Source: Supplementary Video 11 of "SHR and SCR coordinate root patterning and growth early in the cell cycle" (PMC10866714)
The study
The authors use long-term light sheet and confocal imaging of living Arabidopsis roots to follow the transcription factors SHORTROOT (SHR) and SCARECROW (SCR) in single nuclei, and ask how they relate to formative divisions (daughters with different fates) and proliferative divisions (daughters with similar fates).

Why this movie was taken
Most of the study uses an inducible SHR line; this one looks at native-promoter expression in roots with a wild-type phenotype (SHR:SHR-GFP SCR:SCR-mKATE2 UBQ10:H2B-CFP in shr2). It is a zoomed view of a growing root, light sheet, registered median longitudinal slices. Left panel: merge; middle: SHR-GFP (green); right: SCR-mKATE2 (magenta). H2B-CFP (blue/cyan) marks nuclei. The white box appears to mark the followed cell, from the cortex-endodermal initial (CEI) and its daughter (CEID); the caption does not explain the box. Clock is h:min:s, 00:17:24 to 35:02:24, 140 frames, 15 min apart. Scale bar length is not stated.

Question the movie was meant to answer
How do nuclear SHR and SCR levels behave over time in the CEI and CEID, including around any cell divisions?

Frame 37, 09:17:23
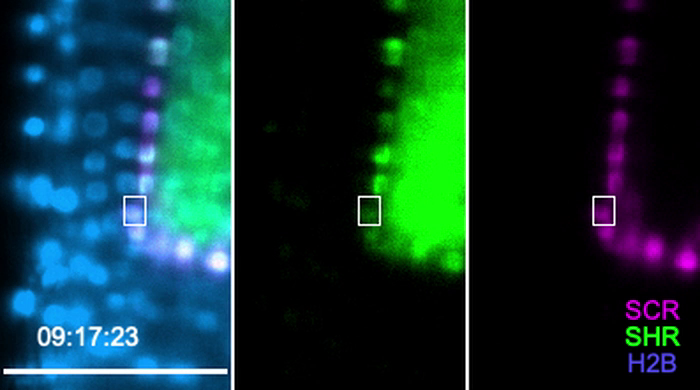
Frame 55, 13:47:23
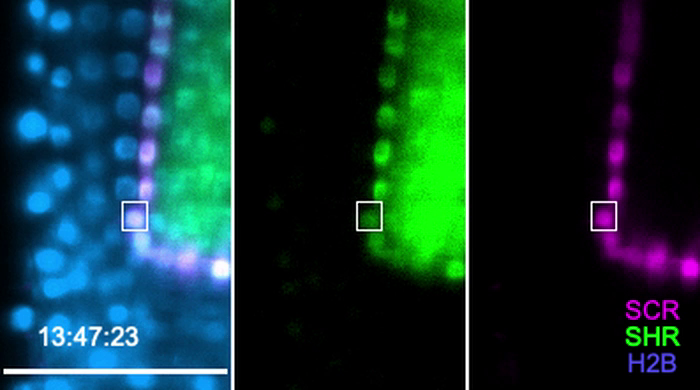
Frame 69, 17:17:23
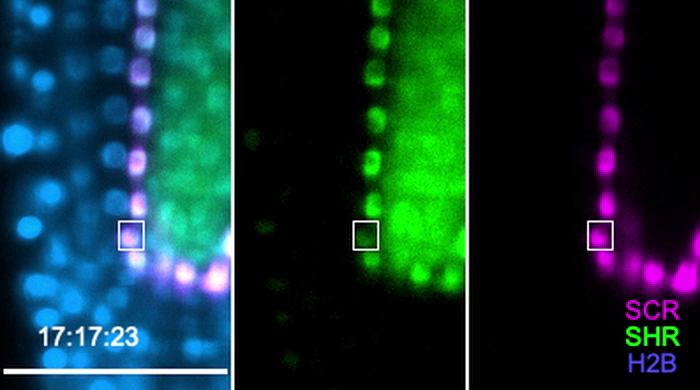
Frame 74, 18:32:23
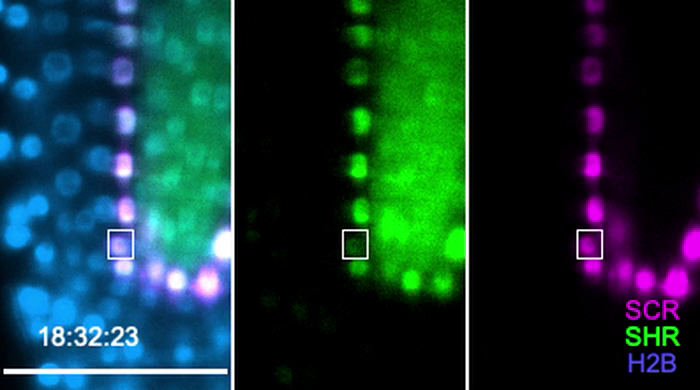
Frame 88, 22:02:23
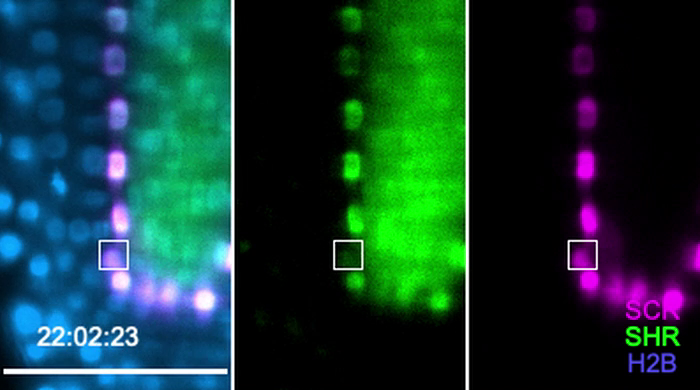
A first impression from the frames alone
Two endodermal sisters refill with very different SHR but divide within about an hour of each other in the same plane. Frames: the lower sister regains SHR to near its rootward neighbours, while the upper one stays poorer and dims further near 18:30. The upper is in mitosis at 24:02-24:17 and the lower at 25:02-25:17, both transversely. Inference: proliferative timing in this pair follows shared birth or inherited state rather than the SHR accumulated. The unequal refill of sisters touching the same stele also suggests local differences in uptake, retention or turnover.

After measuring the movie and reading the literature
Unequal SHORTROOT in sisters, near-synchronous next division
In one living root, one pair of sister endodermal cells held about two-fold different nuclear SHORTROOT for a whole cell cycle yet divided in the same plane 1.25 hours apart, the same gap as a neighbouring sister pair with similar SHORTROOT.

First, what was not tested: with two sister pairs in one root, no image stacks and no perturbation, nothing here shows what sets division time. What follows is one clear case.

After an endodermal cell divides, the mobile factor SHR refills the two daughter nuclei. In 1 of 2 pairs that could be followed from birth to division, the refill is very unequal. The mother divides at 08:02. Until its next division the upper sister's gap-corrected SHR is 0.44 of the lower's, and lower in 59 of 59 frames.

Focus is the obvious worry. The upper nucleus also has less H2B (0.75) and dimmer stele beside it (0.72). But for about nine hours the sisters have equal SCR while SHR differs two- to three-fold, and the upper nucleus's SCR edge is as sharp as the lower's. Its late SHR edge is broader (7.0 against 5.0 pixels), so focus may still contribute after frame 71. The dimming near 18:30 is weak evidence, because SCR and background drop in the same frame. A smooth gradient of supply also fails: the next shootward cell has more SHR than the upper sister in 15 of 15 frames.

The sisters nevertheless divide at about 24:02-24:17 and 25:17, both transversely. The pair just below has similar SHR, as far as clipping allows, and also divides 1.25 h apart. So near-synchrony holds in 2 of 2 pairs, with unequal and with similar SHR.

Evidence runs the other way too. The SHR-poor sister divides first. Over all four cells SHR, SCR and cycle length share the same order, though position does nearly as well, and published imaging finds slower cycles close to the quiescent centre. A modest slowing effect of SHR or SCR is therefore open. Uptake, retention or turnover were not measured.

The source paper is close. Extended Data Fig. 5a-c, representative of 16 cell pairs, shows induced sisters with different SCR and similar SHR dividing formatively at about the same time. Extended Data Fig. 7 plots sister timings, and the text says SHR and SCR orient divisions without committing cells to them. The figure for this movie, Extended Data Fig. 8, covers only the initial and its daughter. In the shoot meristem, birth size predicts which sister goes first. What remains new is a single native-promoter pair unequal in SHR rather than SCR, before proliferative divisions: a modest, expected case worth counting in the existing 3D data.

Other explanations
1. Upper sister off focus or off the median slice, as the main cause of its low SHR (about 15%; larger as a contributor late). For: H2B 0.75, stele 0.72, step at frame 72, wider SHR edge in frames 71-94. Against: SCR in the same nuclei is equal for about 9 h while SHR is 0.37-0.50; SCR edges are as sharp as L's; SHR/H2B is 0.60.

2. Less SHR supplied by the adjacent stele (about 30% as contributor). For: stele ratio 0.72. Against as sole cause: the next shootward cell has more raw SHR than U in 15 of 15 frames (38-52; 223 vs 79), and the nucleus tracked there after its division in 34 of 34 (56-90; 167 vs 105).

3. Dilution by a larger nucleus (about 10%). For: area ratio rises to about 1.2. Against: 0.96 in frames 36-50 when SHR is already 0.37; SHR x area 0.52.

4. Higher SHR (or SCR) lengthens the cycle (about 20%). For: same rank order in 4 of 4 cells, and the SHR-poor sister first in the 1 unequal pair. Against: confounded with pair identity and distance from the QC; equal-SHR pair shows the same gap.

5. Different uptake, retention or turnover: compatible, no flux measured, untested.

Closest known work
Nearest: PMC10866714 (source, opened), Extended Data Fig. 5a-c. Same: sisters with unequal regulator dividing together in the same plane. Differs: there SCR is unequal and SHR similar, in the induced mutant layer, with formative divisions. Left as new: one native-promoter pair with unequal SHR, early-equal SCR and proliferative divisions.

PMC6446972 (passages opened): endodermal cycle median 20.8 h, transit-amplifying range 10-53.6 h, slower near the QC. Same cycle range as here; no SHR or sister analysis in the passages read.

PMC5414177 (passages opened): shoot meristem sisters, 46 synchronous and 125 of 182 asynchronous, larger-at-birth usually first. Same kind of test with size; different organ.

PMC4946880 (passages opened): SHR mobility and retention by SCR in cell populations; no sister pairs in passages read.

PMC7018508 (search opening only): inherited cycle-length correlations in mammalian cells.

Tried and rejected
H2B unmixing: green- and blue-based estimates disagree where blue clips, so H2B ratios are approximate. E-pair SHR is limited by clipping, so 'similar SHR' is less secure than the U/L difference. E1 segmentation merged with neighbours before about frame 56; dropped. Video 8 kymograph: no usable pair. Third pair (born frame 54) leaves the field. Birth cell length, from nuclear spacing, looked roughly equal but is too coarse to test size. My first version overlooked Extended Data Fig. 5; opening it lowered novelty and interest.

